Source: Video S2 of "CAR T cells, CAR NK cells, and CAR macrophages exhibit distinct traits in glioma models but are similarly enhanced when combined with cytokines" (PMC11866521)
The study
The authors make mouse and human T cells, natural killer cells and macrophages carrying an NKG2D-based chimeric antigen receptor (CAR) by mRNA electroporation, and compare how they act against glioma cells in culture and in mice.

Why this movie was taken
It is one of a set of live co-cultures comparing T cells with different receptor constructs and tumour cells alone. Mouse GL-261 glioma cells expressing tdTomato (red) were seeded first in a 96-well plate (10,000 cells); primary mouse T cells were then added at 2 T cells per tumour cell. The T cells were electroporated with mRNA for ZsGreen (green, marks the T cells) and for CARΔ(CD3ζ), a control construct with the NKG2D tumour-binding domain but without the intracellular CD3ζ signalling domain. Single panel, one picture every 10 min; the printed clock (hours:minutes) runs from 00:20 to 34:30 h. Scale bar 100 µm.

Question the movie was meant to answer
What happens to the area covered by glioma cells over time when they are cultured with T cells carrying the receptor without its CD3ζ domain?

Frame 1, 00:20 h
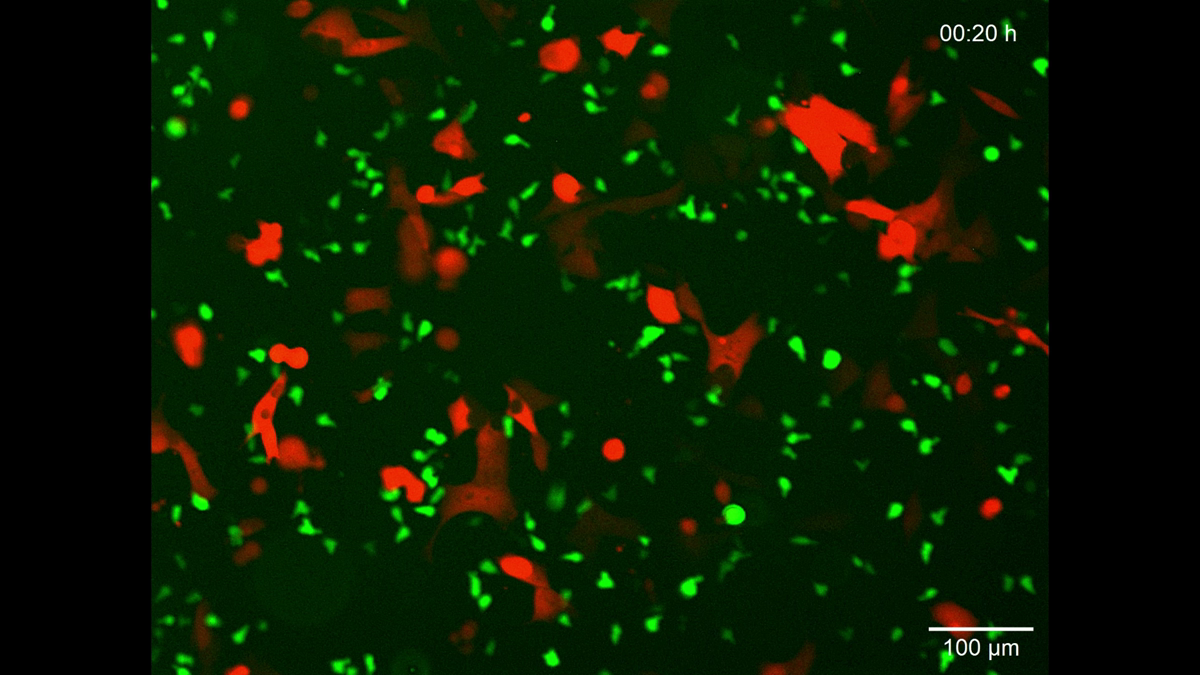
Two populations share this dish: adherent GL-261 glioma cells that make tdTomato, and smaller, motile primary T cells that carry ZsGreen. NKG2D recognises stress ligands, in mouse mainly of the RAE-1 family, which GL-261 is reported to display. In a complete CAR, ligand binding brings CD3ζ together, its ITAMs are phosphorylated by Lck, ZAP-70 is recruited, and the T cell releases perforin and granzymes. These T cells carry the binding domain without CD3ζ, so they should be able to grip a target but receive no killing signal through the CAR. The experiment therefore asks whether binding alone, or any residual activity such as endogenous NKG2D-DAP10, restrains tumour growth. Because the mRNA is transient, receptor and ZsGreen should both fade as it decays.

At 20 minutes the glioma cells are sparse, with much bare substrate to grow into. Many are already spread, with processes and dark nuclei; others are round, either loosely attached, dividing or dying, and one dumbbell-shaped pair may be finishing division. Their tdTomato content varies widely. Most T cells are single and many are elongated or tapered, a shape typical of crawling lymphocytes. A few touch glioma cells, but one frame cannot separate binding from chance encounter, and no killing can be judged yet.

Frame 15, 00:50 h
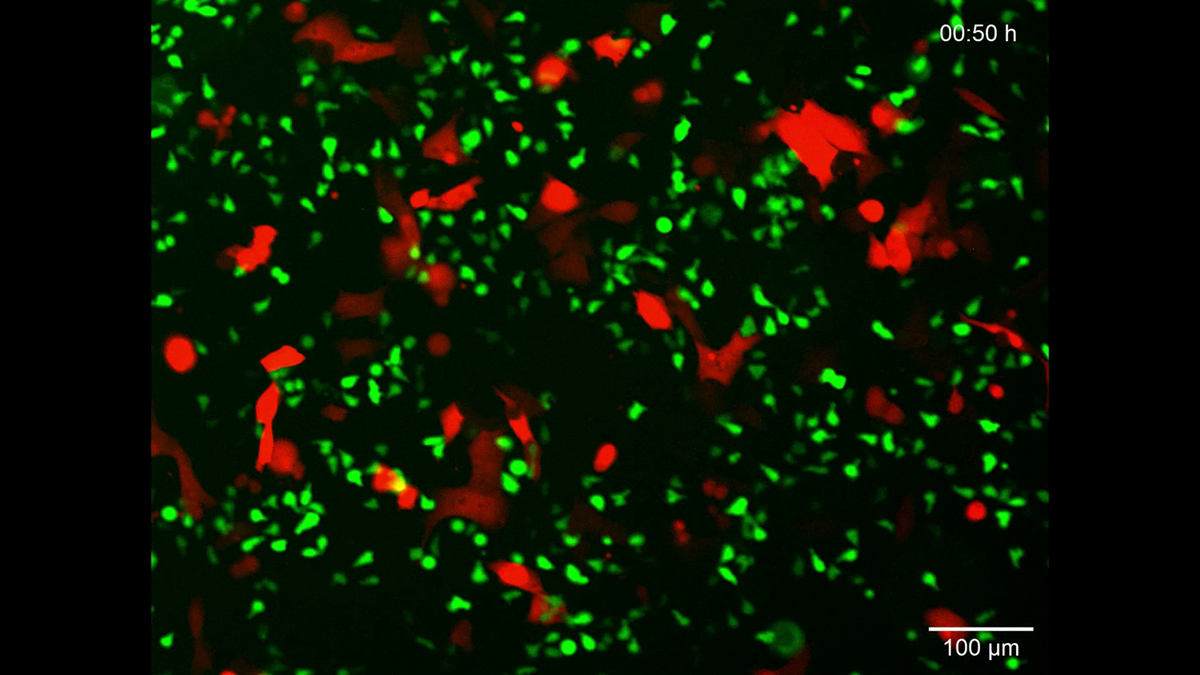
T cells are still arriving on the glioma layer: the number of ZsGreen-positive cells in view has risen by more than half in 30 minutes, from about 230 to nearly 380. That is far too fast for division, so most have probably settled from suspension, and a few blurred round cells still look out of focus. Rising ZsGreen translation could also reveal some previously dim cells. The T cells change position so much between pictures that individuals cannot be followed, while the attached glioma cells stay in register after a small shift following the first picture. That fits active crawling, though fluid movement may still push loosely attached T cells.

More T cells now touch or overlie glioma cells, and a loose group has gathered beside the large bright patch. CAR binding, endogenous adhesion through LFA-1 or simple crowding could explain this.

The glioma cells largely hold their shape. The dumbbell pair has flattened into an angular, spread form, supporting the earlier reading of late division. One elongated cell shortened and then rounded within about 20 minutes, probably entering mitosis, although detachment or early injury remains possible. No clear killing is visible.

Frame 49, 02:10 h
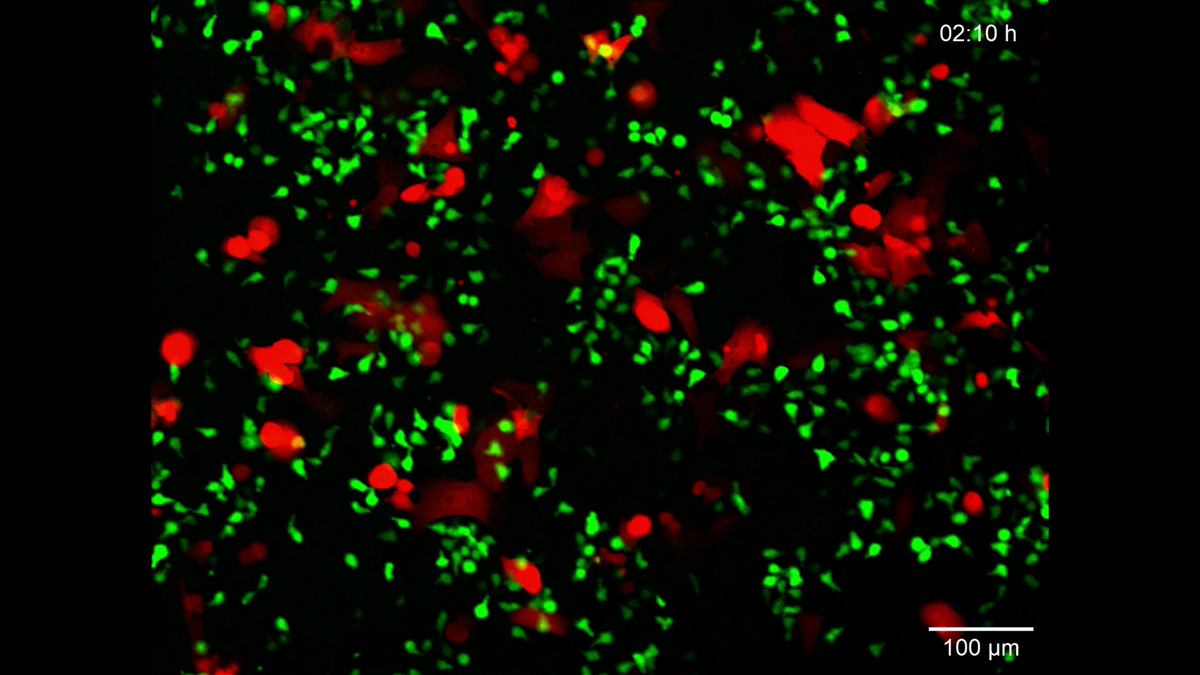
The T cells have mostly finished arriving and are now gathering into loose groups separated by emptier ground. Several groups hold few or no visible glioma cells, so this is probably T-cell-to-T-cell adhesion, as LFA-1 and ICAM-1 support in activated T cells, rather than CAR capture alone. Others sit on or beside tumour cells; overlap of the two signals in this projection shows contact or overlay, not uptake.

The glioma cells are losing spread shape in places. T cells massed at the base of a long cell near the left edge, which then collapsed within about 20 minutes into a ragged, lobed remnant. Another rounded cell near the top broke into a cluster of lobes, resembling apoptotic blebbing, with few T cells attached. The forked central cell also shortened. Contact-dependent injury through endogenous receptors is possible, but background death or ordinary retraction would look similar without a death marker.

Elsewhere, two bright bodies joined by a thin bridge snapped apart, either late cytokinesis or separating neighbours. Most glioma cells persist.

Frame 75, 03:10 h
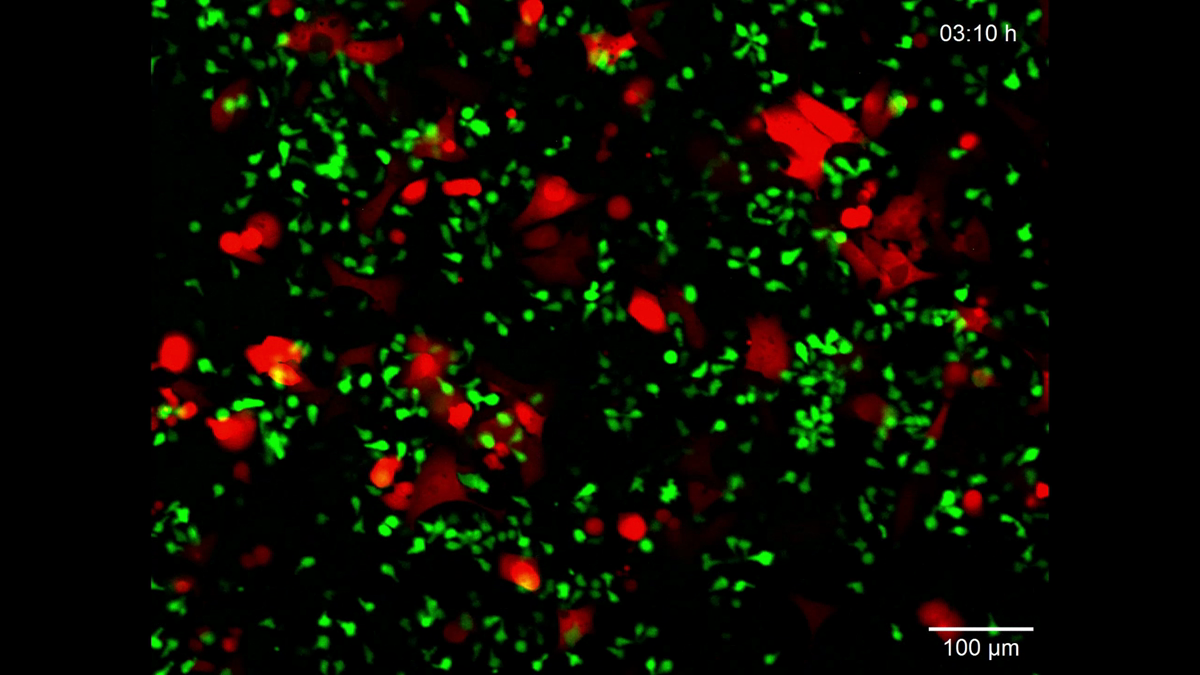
The T cells are sorting into small rosettes, and many of the glioma cells they touch are surviving. In several groups lying on bare substrate, the T cells sit like petals, with rounded bodies outward and tapered ends converging on a point with no visible tdTomato. This supports T-cell-to-T-cell adhesion, probably through their uropods, where other work finds ICAM-1 concentrated. The groups break up and re-form: the lower-right one has dispersed, while dense new ones have formed beside a spreading tumour cell right of centre.

That glioma cell has broadened into a sheet despite its neighbours. Another, rounded on the left with T cells pressed against it, stayed whole and is now growing an angular, flattened edge. A dim patch in the left half has separated into one spread cell and a more rounded mass, probably through glioma migration. Contact alone is therefore not rapidly lethal for these cells, as expected without CD3ζ. Small lobed bodies also persist, so some background or contact-dependent death remains possible.

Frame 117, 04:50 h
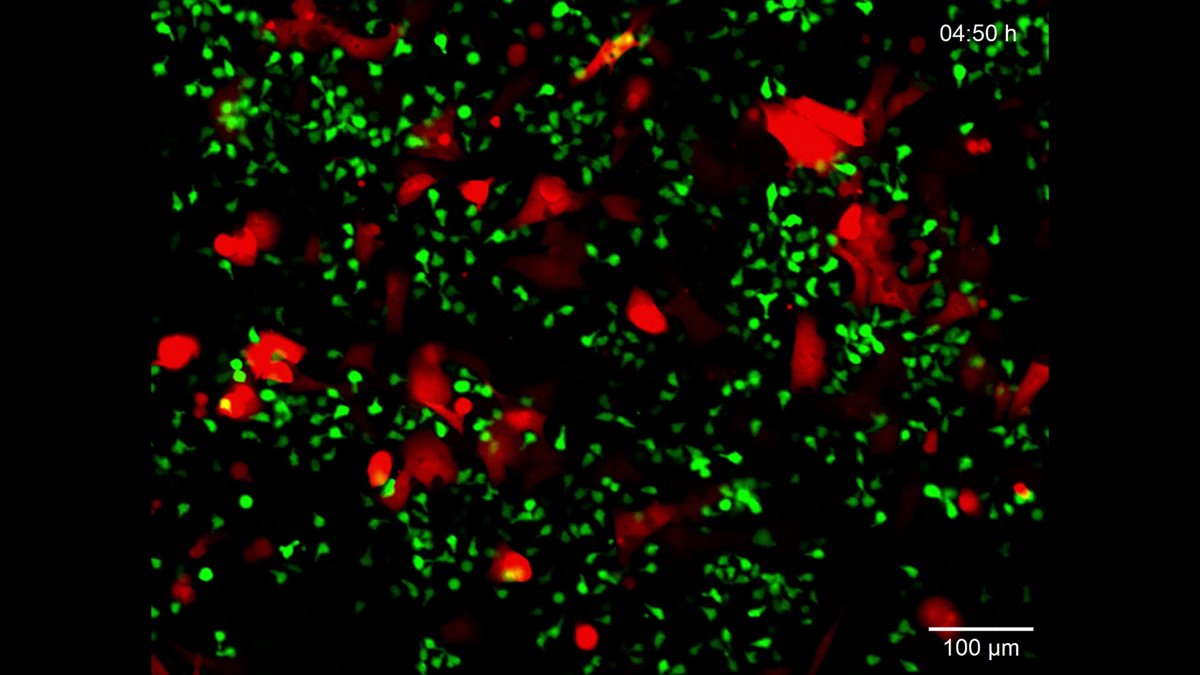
The glioma cells are remodelling and re-spreading among the T cells, with no general collapse. A bright rounded cell below centre flattened into a broad, dimmer sheet within about 40 minutes; a thinner cell puts less tdTomato into each point, so this dimming need not mean lost protein. The two-lobed body beside the right-hand cluster and the rod-shaped cell left of centre also gained angular edges, consistent with attachment or recovery from mitosis. Others are migrating: the broad cell beside the right-hand T-cell group narrowed and shifted by several tens of micrometres, while a dim forked cell at left withdrew its arm and turned into a narrow strip.

T cells remain abundant. Individual rosettes have broken up while others have formed, so their mutual adhesion is reversible, but clustering across the field is no weaker overall. T cells lie over glioma cells only about half as often as chance would predict, so the NKG2D domain is not drawing them onto the tumour in bulk.

The lobed remnant at the left edge stretched and left view, leaving small bodies; its fate is uncertain. A spread cell at the bottom rounded up, through mitosis or injury, and a small round cell at upper right became two-lobed, possibly dividing. At a fixed tdTomato threshold, tumour cells now cover about 16% of the field, slightly more than the 14% at the start, as expected without CD3ζ.

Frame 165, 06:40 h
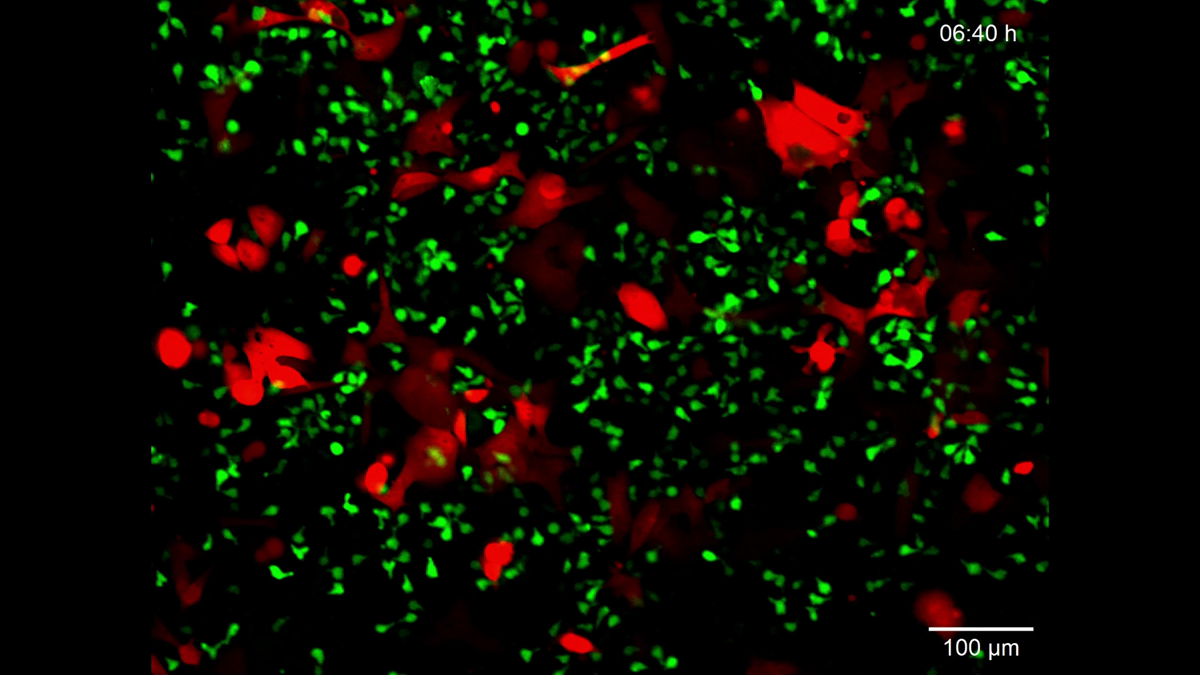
Glioma cells are still cycling among the T cells. The clearest case is the long, block-shaped cell right of centre: it retracted into a compact, bright body within about 20 minutes, stayed rounded for roughly 40 minutes, became two-lobed, and is now sending out short arms. That sequence fits mitosis followed by re-attachment, though the lobes were uneven and its daughters are not clearly resolved, so blebbing remains possible. The heart-shaped body at left and its dimmer neighbour now appear as four wedge-shaped cells, probably daughter pairs. The round cell at the bottom became irregularly lobed, then smoothed into an oval, showing that a lobed outline alone does not prove apoptosis.

Spreading and migration continue: the spindle at top lengthened, while the broad sheet at right contracted into an angular strip as part of it rounded away. T cells dispersed beside that sheet and clustered beneath it. Contact without CD3ζ is not shrinking the tumour layer: it now covers nearly 18% of the field, about a fifth more than at the start.

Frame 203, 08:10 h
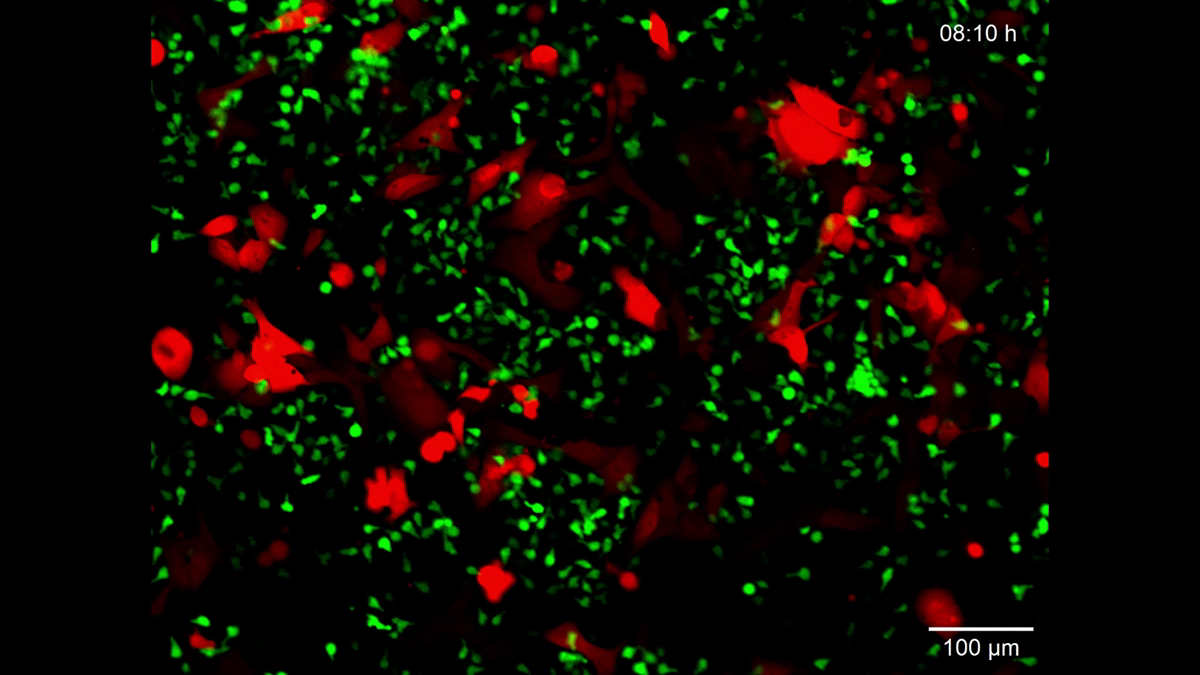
The glioma cells are still dividing or rounding beside T cells, although some now look injured. In the group left of centre, a spread cell with T-cell signal overlying it rounded up between 06:50 and 07:10, stayed smooth and round until about 07:50, and became two-lobed at 08:00. That order and timing fit mitotic rounding followed by cleavage, so this contact did not quickly kill the cell.

Its right-hand neighbour contracted at the same time with T cells on it, then became ragged. The small oval cell below broke into lobes that have persisted for an hour. Both suggest blebbing or local death, perhaps through endogenous receptors, but background death or uneven re-spreading remains possible.

Recovery is clearer elsewhere: the oval at the bottom has flattened into an angular cell, and the short-armed cell right of centre has elongated, which favours survival after rounding. The long spindle at top separated into two bodies, so it was probably two cells end to end. Tumour coverage has edged up to about 18% of the field, so the local losses are being outpaced.

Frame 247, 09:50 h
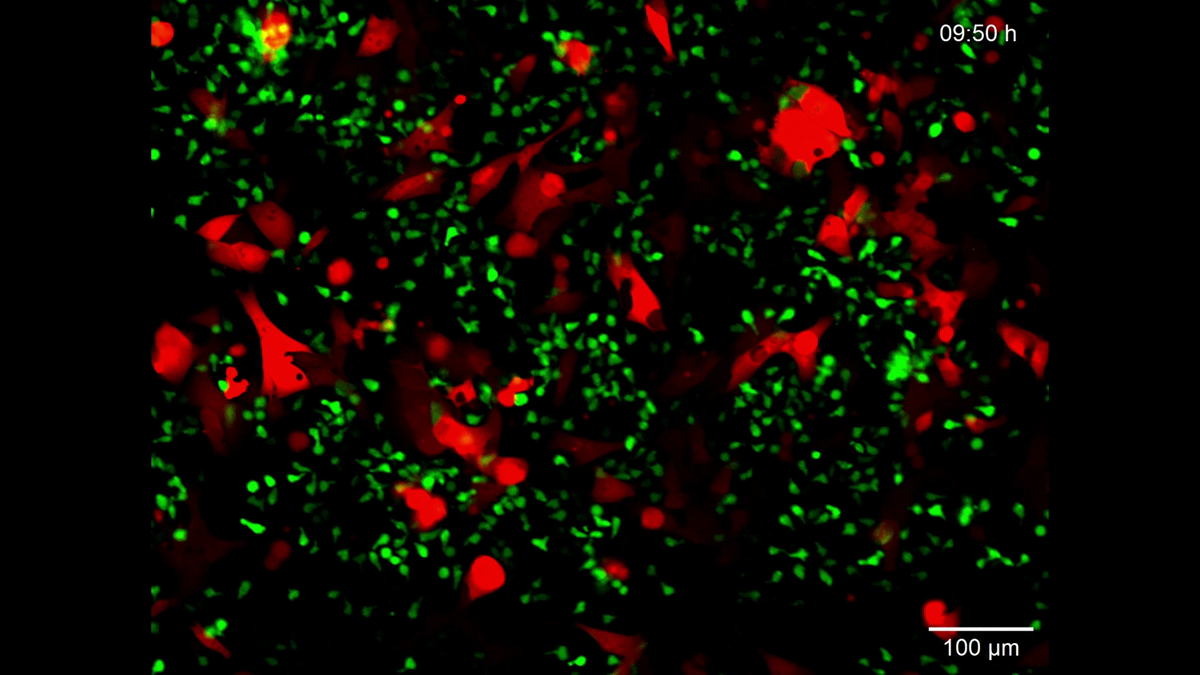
A few glioma cells are attracting T-cell clusters, and some of them are shrinking or breaking up, but most T cells still lie on bare substrate. Across the field T cells overlie tumour only about a third as often as chance would predict. At upper left, a T-cell cluster moved onto an elongated glioma cell over about an hour, while that cell contracted into a compact body. NKG2D binding or ordinary adhesion could hold them there.

Left of centre, a dim spread cell drew into an oval by 09:00-09:10, was smooth and round at 09:20, became lobed at 09:30 and was in pieces with T-cell signal on it by 09:40. That resembles apoptosis, perhaps through endogenous receptors, but spontaneous death cannot be excluded.

The two-lobed cell I read as cleaving merged into a single oval and then re-spread as a broad spindle; division is unproven, but survival is clear. A broad, faint ZsGreen patch drifting across the dim sheet beside it is probably a T cell flattened under or over it. The cell right of centre also spread widely. Losses remain local, and the tumour layer has grown to about 19% of the field.

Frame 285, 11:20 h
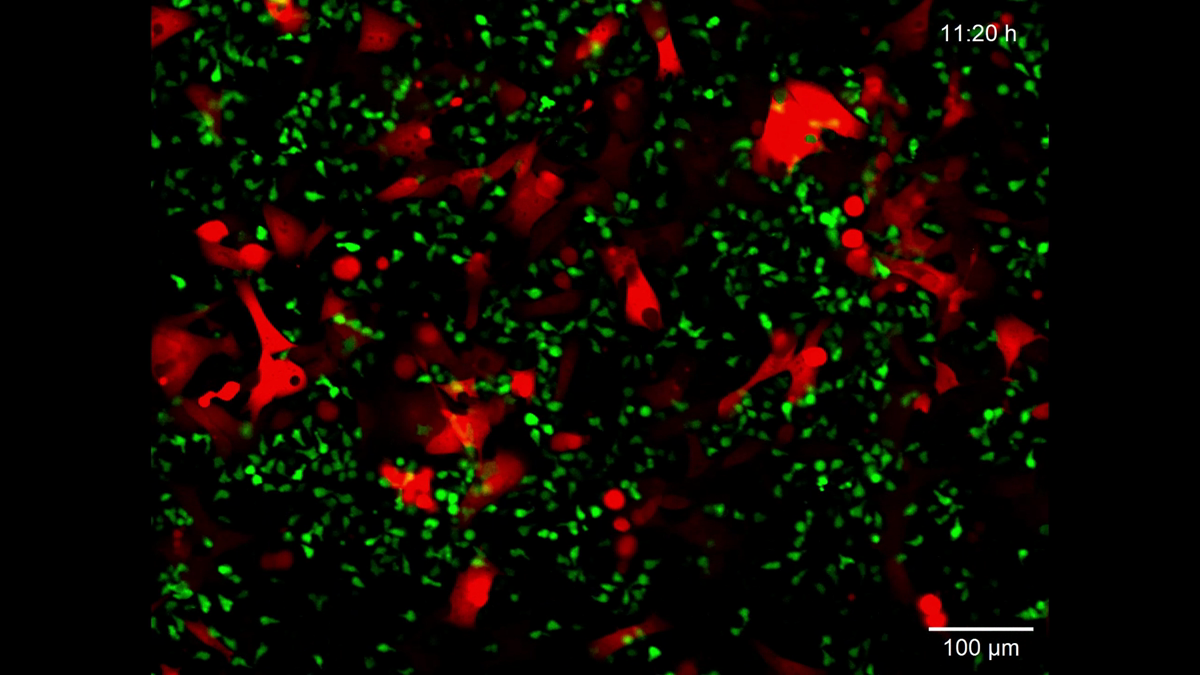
The T cells are letting go of some targets, and glioma cells they had crowded are recovering. Near the top, a compact tumour cell with T cells on it has lengthened into a spindle, with only a little overlap left. The cluster at upper left also thinned after about an hour; its target still makes a bright, compact signal, though it is partly out of view. Without CD3ζ, binding probably does not build a stable lytic synapse, so contraction under T cells was not a sure sign of killing.

Re-spreading is common: the rounded cell at the left edge is now a broad, dimmer sheet with arms, and the round cell at the bottom has elongated.

Injury remains possible locally. The lobed cell left of centre smoothed into an oval, then turned ragged and kept changing outline, which fits blebbing death or blebby motility. At right, a branched tumour body became two spheres within 20 minutes beside a T-cell cluster; two neighbours rounding, division or injury could explain it. Even so, the glioma layer now covers about 20% of the field, roughly 40% more than at the start, so growth and spreading exceed these losses.

